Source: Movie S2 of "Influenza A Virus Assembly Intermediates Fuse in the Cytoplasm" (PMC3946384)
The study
The authors ask how the eight RNA segments (vRNA) of influenza A virus, which are copied in the nucleus and packaged into new virions at the plasma membrane, are transported and assembled inside infected cells. They use multicolour RNA FISH in fixed cells and a fluorescent virus in live cells.

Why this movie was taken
It is part of the live-cell description, in a human lung epithelial line (A549); a companion movie shows MDCK cells. Cells were infected (MOI 5) for 16 h with WSN PA-GFP, an A/WSN/1933 (H1N1) virus whose polymerase subunit PA is fused to full-length GFP. PA associates with the ends of vRNA segments, and the authors use its GFP signal as a stand-in for vRNA. Single panel, greyscale, brighter = more PA-GFP; there is no separate nuclear or membrane marker. Inverted selective-plane illumination microscopy (iSPIM): 40 planes, 1 µm apart, every 2 s for 30 min; whether a frame is a projection or one plane is not stated. Printed clock 00:00:00 to 00:29:56 (h:min:s). Scale bar 10 µm.

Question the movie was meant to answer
Where is the PA-GFP signal in infected cells, and how does it behave over time?

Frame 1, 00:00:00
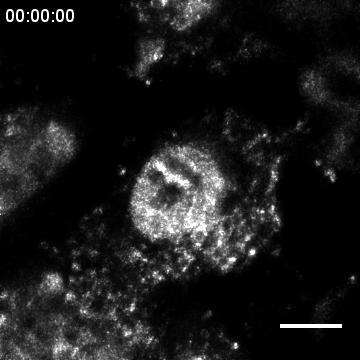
Influenza A virus has taken over these lung epithelial cells. Its polymerase (PA, PB1, PB2) sits at the paired ends of each of eight vRNA segments, which are coated along their length by nucleoprotein to form vRNPs. Known from other work, vRNPs are made in the nucleus, exported through nuclear pores by the CRM1 pathway with viral M1 and NEP, and carried toward the plasma membrane largely on Rab11-positive recycling membranes, partly along microtubules. A virion needs all eight segments, so they must meet somewhere; the movie can test whether cytoplasmic PA-GFP sits still, travels or merges on the way.

At 16 h the central cell appears to be in a late stage, with polymerase in both compartments. PA-GFP fills a round body about 15 µm across, almost certainly the nucleus, sparing dark pockets that are probably nucleoli and concentrating in a band between them. This pool may include newly imported PA as well as vRNPs. Outside, PA-GFP forms many puncta of uneven brightness, crowded on one side of the nucleus and reaching the apparent cell margin, as expected if exported vRNPs gather on membranes or in clusters. The brighter puncta probably hold more PA copies, but one still frame cannot show movement or which segments they carry. Neighbouring cells differ in brightness and pattern, perhaps through infection stage or focal depth.

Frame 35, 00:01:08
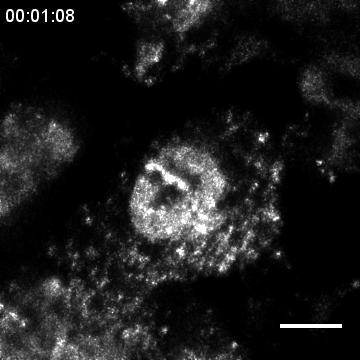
The cytoplasmic PA-GFP pool is mobile, while the nuclear pool keeps its layout. Within about a minute the puncta beside the nucleus and along the cell margin rearrange so much that most cannot be matched between the two frames, whereas the intranuclear band and dark pockets persist with only slight changes in shape. Whole-cell drift therefore cannot explain the reshuffling. Such speed suggests that PA, probably within vRNPs, rides on motor-driven membranes, though jiggling and movement through focus could contribute. Some puncta now lie in roughly parallel rows, as cargo on microtubules might, but no filament is labelled.

Not every punctum behaves alike. On the far side of the cytoplasm, a loose arc of puncta gives way within about 30 s to a compact bright cluster that then stays put, compatible with vRNP carriers gathering, although fusion is not resolved. Bright patches also build up at the nuclear edge facing the crowded cytoplasm; they could be perinuclear carriers, perhaps lying over the nucleus, so they are not evidence of export.

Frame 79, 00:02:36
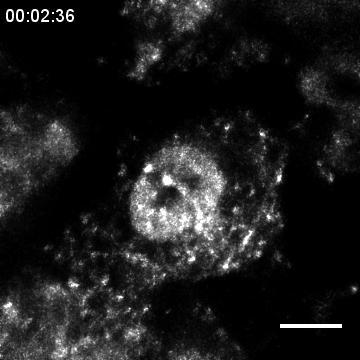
The bright band across the nucleus breaks up while the nucleus around it holds its shape, so my earlier description of a stable nuclear layout needs correcting: the outline and dark pockets persist, but the band does not. By 00:01:36 the roughly 7 µm band has parted near the nuclear margin. Its inner piece then dims from its deeper end until, by 00:02:24, two compact spots about 3.5 µm apart and a faint deeper thread remain. Over the same minute the band's path shifts sideways by about 0.7 µm, toward the largest dark pocket. A sloping sheet, such as a fold of the nuclear envelope holding PA, would shift and break up like this if the nucleus turned slightly: that pocket is nearly as dark as the space outside the cell, so the view is probably a thin section. A deformable assembly of PA, or carriers moving inside a fold, could also explain it, and nothing here shows export.

In the cytoplasm, PA-GFP puncta keep reshuffling, while the cluster on the far side remains near its place. By 00:02:36 some signal beside the crowded margin forms streaks up to about 3 µm long, perhaps tubular carriers, aligned puncta or cargo moving during acquisition.

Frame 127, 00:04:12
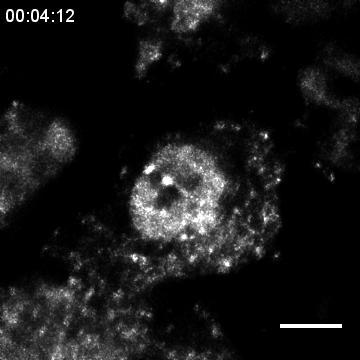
The two bright nuclear spots have settled into a stable state, while cytoplasmic PA-GFP keeps exchanging. Since the band broke up, both spots have stayed about 3.5 µm apart beside unchanged dark pockets, with only the marginal one lengthening slightly along the nuclear edge. Whatever shortened the band was therefore a brief episode, and these spots are not trafficking like the puncta outside.

At the edge facing the crowded cytoplasm, PA-GFP condenses into a bright patch beside a small notch in the nucleus by 00:02:52, then keeps changing shape and is looser by 00:04:12. This fits carriers gathering and dispersing in a nuclear indentation, possibly near the microtubule-organizing centre, where Rab11 membranes concentrate in many cells; neither is labelled here.

The streaks near the margin are gone within 16 s, which favours moving or transiently aligned cargo over lasting structures. A few bright puncta nonetheless remain or recur at almost the same marginal positions, so carriers probably alternate between travel and tethering, though nothing shows virus budding there.

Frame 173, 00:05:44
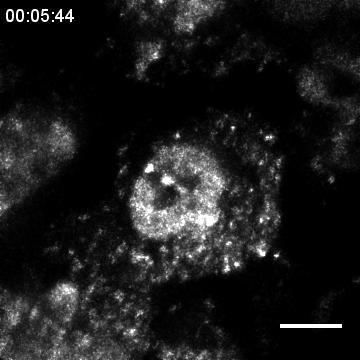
PA-GFP gathers again at the nuclear edge facing the crowded cytoplasm, so this accumulation is reversible. The patch has largely dispersed by 00:04:28, then rebuilds from about 00:04:56 into a compact mass roughly 3 µm across by 00:05:44. Because the rest of the nucleus does not brighten with it, illumination is an unlikely cause. Carriers probably collect there, clustering in the nuclear indentation or over it; local enrichment inside the nucleus or a shift in depth remains possible.

At the cell's outer corner, PA-GFP brightens by 00:04:40 and stays near that site for the next minute while surrounding puncta reshuffle. This strengthens the case for intermittent tethering, without showing packaging. The two nuclear spots keep their spacing, and the marginal one becomes rounder again.

In the adjacent cell, a rounded PA-GFP-filled body about 4–5 µm wide becomes distinct from 00:04:56, perhaps a bleb swelling with cytoplasm or a structure entering focus.

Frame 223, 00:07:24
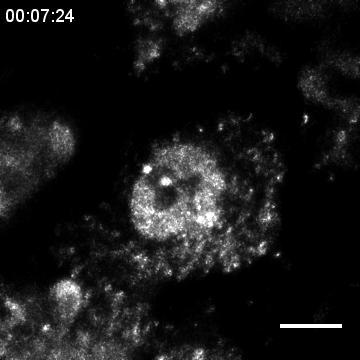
The gathering place at the nuclear edge outlasts any one arrangement of its PA-GFP. The patch loosens by 00:06:00, is compact again by 00:06:16 with a second spot beside it, then spreads, splits and partly regroups by 00:07:24 without leaving the indentation. This fits a perinuclear hub through which carriers pass, more than one aggregate that grows steadily, although entry and exit are not resolved.

Below the nucleus, cytoplasmic PA-GFP falls into short, roughly parallel streaks by 00:07:08–00:07:24. Their return suggests that carriers repeatedly share tracks, probably microtubules. Signal at the outer corner persists or recurs, again compatible with tethering.

The two nuclear spots keep their spacing, but the inner one loses its short tail and the marginal one now sits right at the nuclear outline, favouring association with the envelope.

The adjacent cell's rounded body has lasted over two minutes and brightened along its cap, making a brief expand-and-retract bleb less likely.

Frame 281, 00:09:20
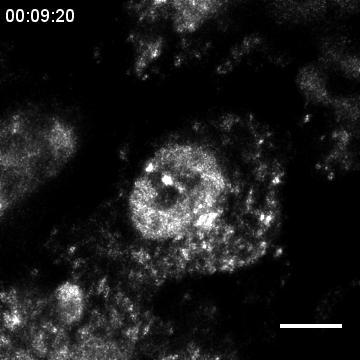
PA-GFP in the nucleus is still being remodelled: the inner spot regains a thin tail about 2 µm long, away from the marginal spot and between the dark pockets. The tail comes back from about 00:08:12, along nearly the line it held before, and lasts through 00:09:20 with only momentary dimming. My earlier reading of a single brief episode followed by a stable state was therefore too simple. A path used again favours a narrow fold of the nuclear envelope, which PA-bearing carriers could enter or which slight tilting could bring back into view; an elastic assembly could look similar.

At the nuclear indentation, PA-GFP is loose until about 00:08:00, then regathers into a compact, brighter mass by 00:09:00, another cycle at the presumed hub.

Near the outer margin, two bright puncta about 1 µm apart stand side by side from about 00:07:36 and are still paired at 00:09:20. They stay together for more than a minute and a half without visibly merging while neighbours reshuffle, so close, tethered carriers need not fuse quickly.

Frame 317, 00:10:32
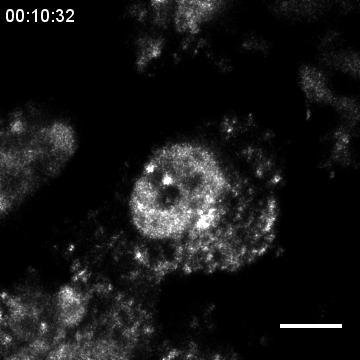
The PA-GFP band across the nucleus re-forms and breaks up again, so its earlier loss was not permanent. By 00:09:32 a thin bridge joins the two spots and the inner tail is bright, making a line about 6–7 µm long that runs parallel to the original band, roughly 0.6 µm nearer the largest dark pocket. The bridge weakens by 00:09:56, the spots look separate by 00:10:08, and the tail is gone by 00:10:32. The nuclear outline and dark pockets barely change meanwhile, so a persistent fold of the nuclear envelope is a reasonable guess, with PA-bearing carriers filling and leaving it. A small tilt through focus could also hide and reveal a permanent sheet, and the sideways offset makes that hard to set aside.

The presumed hub in the nuclear indentation stays compact throughout, a quieter phase than before. At the outer margin, the paired puncta give way from 00:09:44 to shifting clusters, and by 00:10:32 PA-GFP lines about 5 µm of the cell edge. Carriers are probably collecting beneath the plasma membrane, but neither packaging nor budding is resolved.

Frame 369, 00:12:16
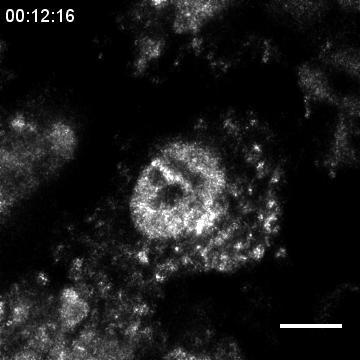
The line of PA-GFP across the nucleus returns together with a rearrangement of the whole nuclear interior. The two spots are still separate at 00:10:48, a bridge joins them by 00:11:04, and the line reaches about 6–7 µm by 00:11:24. Within the same half minute its path moves about 0.5 µm away from the largest dark pocket, back to roughly where the band lay in the first minute, and a dark strip opens alongside it. Neighbouring cells show no matching change. The nucleus has therefore probably turned slightly and brought a sloping PA-rich sheet, perhaps an envelope fold, back into view along its length. Both spots lose their compact brightness as the line appears, so material spreading out of them could contribute, with PA-poor cytoplasm in a deepening fold as the dark strip. The line is still present at 00:12:16, though more diffuse, outlasting its previous return.

The presumed hub loosens, then regathers by 00:11:24 into a mass elongated along the nuclear edge, narrowing by 00:12:16. At the outer margin, the PA-GFP lining breaks into separate puncta by 00:11:04, then into shifting clusters, so carriers gather there without forming a lasting layer.

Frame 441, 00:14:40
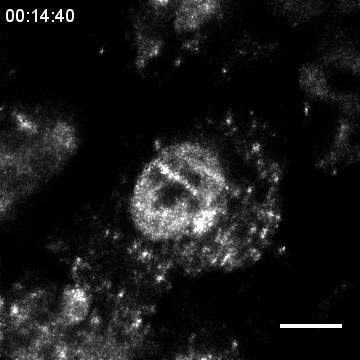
The line of PA-GFP across the nucleus settles into its longest-lived form so far. Present in every view since 00:11:24, it lengthens to about 8 µm and becomes thinner and straighter by 00:14:40, one end still at the nuclear margin. Lasting over three minutes, this strengthens the case for a persistent envelope fold with carriers or PA spread along it, though a flatter orientation to the focal plane could also help. The dark strip beside it shortens and varies while the line stays, so the two need not be one structure, as I suggested. A fainter parallel streak appears nearer the crowded side by 00:14:16, possibly a second fold.

The presumed hub spreads along the nuclear edge at 00:13:04–00:13:28, then regathers into a compact mass 3–4 µm across, again cycling without leaving the indentation.

In the cytoplasm, a bright punctum beyond the nucleus holds nearly the same place throughout, probably tethered, while neighbours reshuffle. Streaks near the lower margin at 00:14:16 and 00:14:40 share an orientation, again suggesting common tracks.

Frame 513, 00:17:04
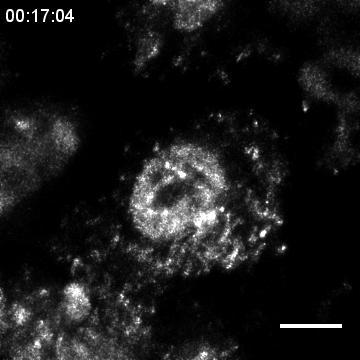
The nuclear interior rearranges, and PA-GFP disappears from the deeper part of the line as it does, so the form I said had settled was only a longer phase. Within 24 s, by 00:15:04, the 8 µm line shortens to its marginal half, which moves about 0.9 µm sideways, away from the large dark pocket. That pocket lengthens into the space where the deeper half lay. Neighbouring cells show no matching change, so the nucleus itself has probably turned or tilted and now cuts the PA-rich structure elsewhere; carriers leaving a fixed fold would not move the pocket and the line together. By 00:15:28 the remaining half has parted into a round spot and a short bar, about 2.3 µm between centres, and these persist through 00:17:04.

Beside the presumed hub, which stays bright while changing shape, a punctum holds its place at the nuclear edge from about 00:15:00 onward, probably tethered. Another stays near the outer margin and brightens from 00:16:16.

By 00:17:04, cytoplasmic PA-GFP between hub and lower margin lies in short, oriented streaks, consistent with shared microtubule tracks, though direction of travel is unresolved.

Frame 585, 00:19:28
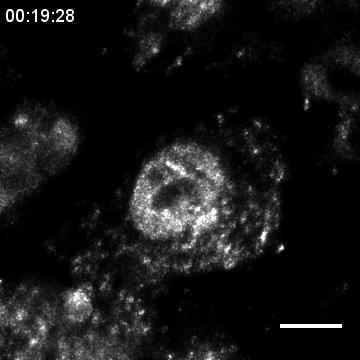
PA-GFP fills only the marginal half of the line across the nucleus. The gap between spot and bar closes from about 00:17:28, leaving a nearly continuous bar of about 4 µm by 00:18:40 that persists through 00:19:28; the deeper half does not return. The large dark pocket and the bar's position are little changed, so this time a turn of the nucleus is less needed to explain it. Redistribution of PA-bearing material along a fold would fit, although no envelope marker confirms one.

At the presumed hub, PA-GFP changes from a compact mass into a streak about 7 µm long by 00:19:04, running from the indentation along the nuclear edge into the cytoplasm. Carriers may be spreading along a shared track, but direction is unresolved. The punctum beside the hub stays at the same spot on the nuclear edge, dimming at times, and has now lasted more than four minutes, so carriers can probably be tethered near the nucleus as well as at the cell margin.

Two bright puncta near the outer margin persist too, while the cytoplasmic streaks give way to scattered puncta. This strengthens the case for tethered and mobile carriers coexisting; budding remains unresolved.

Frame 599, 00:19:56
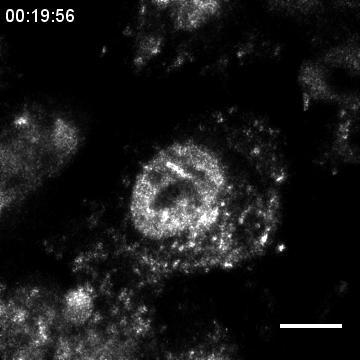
The track-like arrangement of PA-GFP leading out of the presumed hub becomes beaded. The streak from the nuclear indentation into the cytoplasm is still recognisable at 00:19:52. By 00:19:56 its outer part looks like separate puncta, several still close to the same path below the nucleus, while a bright patch stays at the nuclear edge. This suggests the streak was a line of separate carriers and not one tubule. In other work labelled vRNPs moved along microtubules at about 1.5 µm/s on average (PMC3120830), fast enough to rearrange a few micrometres in 4 s, though so brief a change could also come from a slight focus change.

In the nucleus, the marginal half of the line stays filled and becomes a sharper, straighter bar of 4–5 µm, and the deeper half remains empty. This again fits PA-bearing material confined along a fold.

From 00:19:44, puncta border a PA-poor area about 3 µm wide near the outer margin, perhaps a vacuole that excludes carriers. The two bright marginal puncta persist beside it, so tethering there outlasts the reshuffling.

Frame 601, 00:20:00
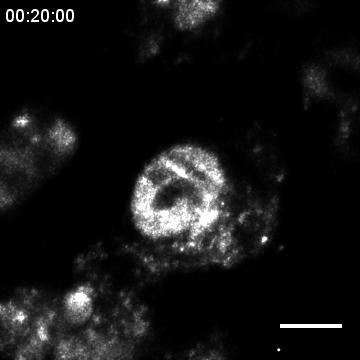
PA-GFP has not moved into the nucleus here; this time point is recorded or rendered differently. Bright regions gain and dim ones lose in every cell at once: within 4 s the nuclear pool brightens while puncta in the thin cytoplasm fade, the faint background falls to almost nothing, and fine grain is smoother. Import could hardly do this in all cells together with nuclear layout unchanged. Averaging through more depth, which favours thick nuclei over small puncta, or another optical level would fit.

The system itself looks unchanged. The 4–5 µm nuclear bar, the large dark pocket and the bright hub are where they were, but because the kind of image is uncertain their survival says little about how deep the bar runs. Short streaks lead from the hub into the cytoplasm, suggesting tracks converge there, and the punctum at the nuclear edge beside it is still in place.

Of the two marginal puncta, one stays bright and the outermost nearly vanishes. With other small puncta dimming in all cells, this is no evidence that it was released.

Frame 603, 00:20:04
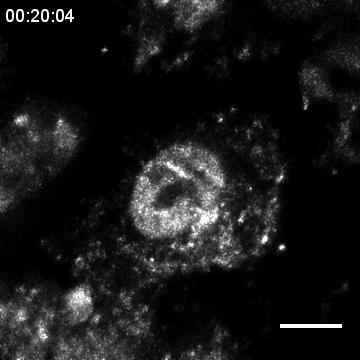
The infected cell has kept its PA-GFP in both compartments: within 4 s the nuclear pool returns to its former level and the cytoplasmic puncta reappear around the nucleus, including on its far side. Neighbouring cells regain peripheral puncta at the same moment. Import and re-export could not do this so fast in every cell, so the reversal confirms that the previous view differed in how it was recorded or rendered and not in what the cells were doing.

The outermost marginal punctum is back beside its bright partner, at the place it held before. It was not released, which is consistent with tethering near the plasma membrane.

The 4–5 µm nuclear bar and the large dark pocket are as they were, still compatible with PA along a fold, although no envelope marker confirms it. PA-GFP also stays concentrated at the presumed hub. The signal leading from it into the cytoplasm now looks mostly punctate, so it may be carriers spaced along shared tracks, but the altered view in between prevents following individual ones.

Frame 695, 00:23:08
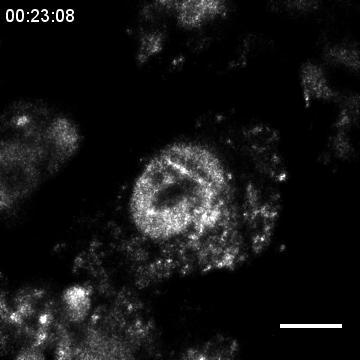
PA-GFP reappears in the deeper part of the line across the nucleus, which had been empty since about 00:15, while the whole line drifts. The 4–5 µm bar holds through 00:22:08, breaks into beads at its marginal end by 00:22:40 with a faint thread beyond, and by 00:23:08 is a thinner line of about 7–8 µm. Over the last two minutes it has moved 0.3–0.5 µm farther from the large dark pocket, so it is not retracing a fixed path. The marginal half loses brightness as the line extends, so material may be spreading inward along a fold, but a slow turn of the nucleus could expose more of a sheet in the same way.

In the cytoplasm, PA-GFP collects in a new place: a compact patch forms at the lower cell margin by 00:21:36 and stays, with changing shape, through 00:23:08. Carriers probably tether under the membrane there; budding is unresolved. The bright outer marginal punctum, steady until about 00:22:08, gives way to a loose cluster, while its outermost partner dims but remains. Tethering therefore seems to last minutes, though depth could contribute. The presumed hub loosens and regathers again without leaving the indentation.

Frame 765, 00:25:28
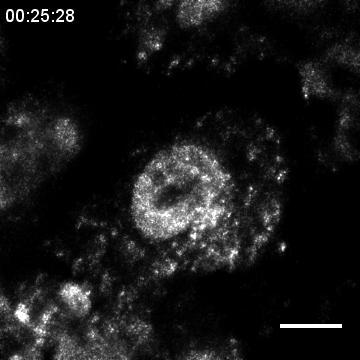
The line of PA-GFP across the nucleus slides and breaks up, including the marginal half that had always survived. At 00:23:32 the marginal half is thick and beaded. From 00:23:52 the line fades while moving sideways, about 1 µm farther from the large dark pocket between 00:23:00 and 00:24:40. It survives as a faint, broken thread at 00:24:40–00:25:04 and leaves only scattered spots by 00:25:28. My idea of material anchored at the nuclear margin was therefore too strong. A structure that moves as it fades fits a sloping sheet passing out of a thin section as the nucleus slowly turns; carriers leaving a fold, or the fold closing, would also remove the line. The nuclear outline and large dark pocket persist and the surrounding nucleus does not clearly brighten, so the movie does not show that PA was released there.

In the cytoplasm, the patch at the lower margin persists until about 00:23:52, then breaks into shifting puncta, limiting its tethering to a few minutes. Meanwhile two puncta at the outer edge hold their places throughout, probably tethered, with no resolved budding. The presumed hub spreads along the indentation, then regathers by 00:24:40, outlasting the nuclear line.

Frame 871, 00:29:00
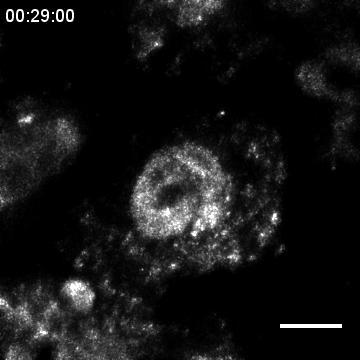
A line of PA-GFP is again visible across the nucleus, but not where the earlier one lay. A faint line emerges by 00:26:40, is clear by 00:27:12 and lasts through 00:29:00, thin and about 6 µm long. It runs parallel to the bar seen at 00:20–00:21 but about 2 µm farther from the large dark pocket, and it does not reach the old marginal end. The nuclear outline and that pocket hardly change. This may be the same structure after further sliding, as a sloping envelope fold would do in a slowly turning nucleus, or the second, parallel streak seen earlier near that place. Refilling of one fixed channel is therefore not established.

The presumed hub becomes diffuse around 00:26:40, then regathers by 00:27:52 into a bright, lobed mass in the same indentation.

At the outer margin, PA-GFP forms a streak along the cell edge at 00:26:40. By 00:27:52 a bright punctum stands out there and holds its place through 00:29:00, as if carriers travelled or aligned beneath the membrane and some then tethered. The outermost punctum dims but remains, which need not mean budding.

The adjacent cell's rounded body is still present, making a transient bleb still less likely.

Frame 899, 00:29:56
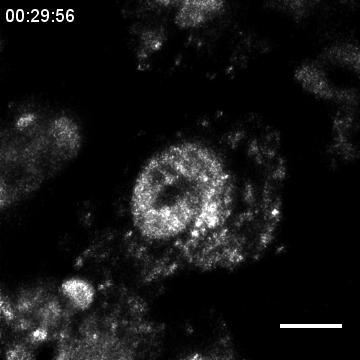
The line of PA-GFP across the nucleus fades again. It is much fainter within 12 s and gone by 00:29:20, leaving scattered spots at the end, which lie more than 1 µm nearer the large dark pocket than the line did. The outline and large pocket persist, but a smaller dark pocket near the line sharpens as it fades. Such joint changes fit a small turn of the nucleus that takes a sloping sheet out of view; carriers emptying a fold remain possible, and without an envelope marker the fold itself is a guess.

The presumed hub stays bright in its indentation, and a punctum at its lower tip holds its place in most views. At the outer margin the bright punctum and its dim partner also stay while neighbours reshuffle, so tethering there lasts to the end.

After 30 min the cell still has a large nuclear pool and a restless cytoplasmic one. vRNP carriers therefore probably cycle through gathering, travel and tethering, but segment identity, lasting fusion and budding cannot be read from PA-GFP alone.

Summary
Influenza polymerase assembles with vRNA and nucleoprotein into vRNPs in the nucleus. Known from other work, exported vRNPs ride Rab11 membranes, partly along microtubules and in both directions (PMC3120830), and are also found on a modified endoplasmic reticulum (PMC5680169). At 16 h PA-GFP occupies both compartments of the central A549 cell and does so through 00:29:56, dimming by about a fifth, probably through bleaching. The movie therefore shows redistribution within an established infection.

The nuclear pool keeps its outline and a large dark pocket, probably a nucleolus. A bright line across it breaks up and returns (two spots by 00:02:24, about 8 µm long at 00:14:40, scattered spots at 00:25:28, a line again at 00:27:12). It also shifts sideways, most sharply near 00:15, when the pocket lengthens too, so the nucleus probably turns within a thin optical section.

Cytoplasmic puncta reshuffle within seconds to a minute and sometimes align in streaks (00:07:08–00:07:24, 00:17:04), suggesting shared tracks. They gather and disperse in a nuclear indentation, probably a trafficking hub, while some at the cell margin and one at the nuclear edge (from about 00:15) stay for minutes, probably tethered. The apparent nuclear gain at 00:20:00, reversed by 00:20:04 in every cell, is a change in how that view was recorded or rendered, not import.

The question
The movie answers partly. Location is clear at the level of the cell: PA-GFP fills the apparent nucleus, avoiding dark pockets, and forms cytoplasmic puncta reaching the cell edge (00:00:00, 00:29:56); the companion MDCK cell shows the same two pools. Behaviour is also clear in outline: the nuclear pool persists, while cytoplasmic puncta are mobile and reversibly clustered (compare 00:00:00, 00:07:24 and 00:14:40), with a few long-lived ones (00:20:04, 00:29:56). Individual routes, direction, fusion, nuclear export and budding are not resolved. Without organelle markers, compartments are inferred from shape. PA-GFP also cannot separate vRNPs from free polymerase or identify segments, so it does not show where the eight segments assemble.

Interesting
1. The nuclear line changes form as it moves: it was full in the first minute and again at 00:11–00:14 in nearly one position, two spots for most of the time between when displaced about 0.7 µm, and by 00:27–00:29 lay about 2 µm from its place at 00:20. A sloping envelope fold or PA-rich sheet in a turning nucleus would do this; carriers filling and emptying a fold, or a deformable PA assembly, could add to it. I am fairly sure of the movement, not of the structure. Elsewhere PA fills infected nuclei evenly and Rab11 is absent from them (PMC6946661). Full z-stacks with lamin and Rab11 markers, then correlative electron microscopy, would test this.

2. PA-GFP repeatedly regathers in the nuclear indentation, which may hold the microtubule-organizing centre and Rab11 recycling membranes; early in infection vRNPs do cluster at that centre (PMC8136845). The recurrence is fairly secure, the identity a guess. Pericentrin and Rab11 labels, nocodazole, and photobleaching to measure exchange would test it.

3. In the adjacent cell, a rounded PA-rich body persists from about 00:05 to the end, dimmer and tapering toward that cell's interior around 00:13, then bright and sharply bounded. It could be a long-lived bleb or other protrusion, which the taper slightly favours, a micronucleus importing polymerase or part of a dying cell; my confidence in any one is low. DNA, lamin, membrane and caspase markers, plus vRNA FISH, would distinguish them.

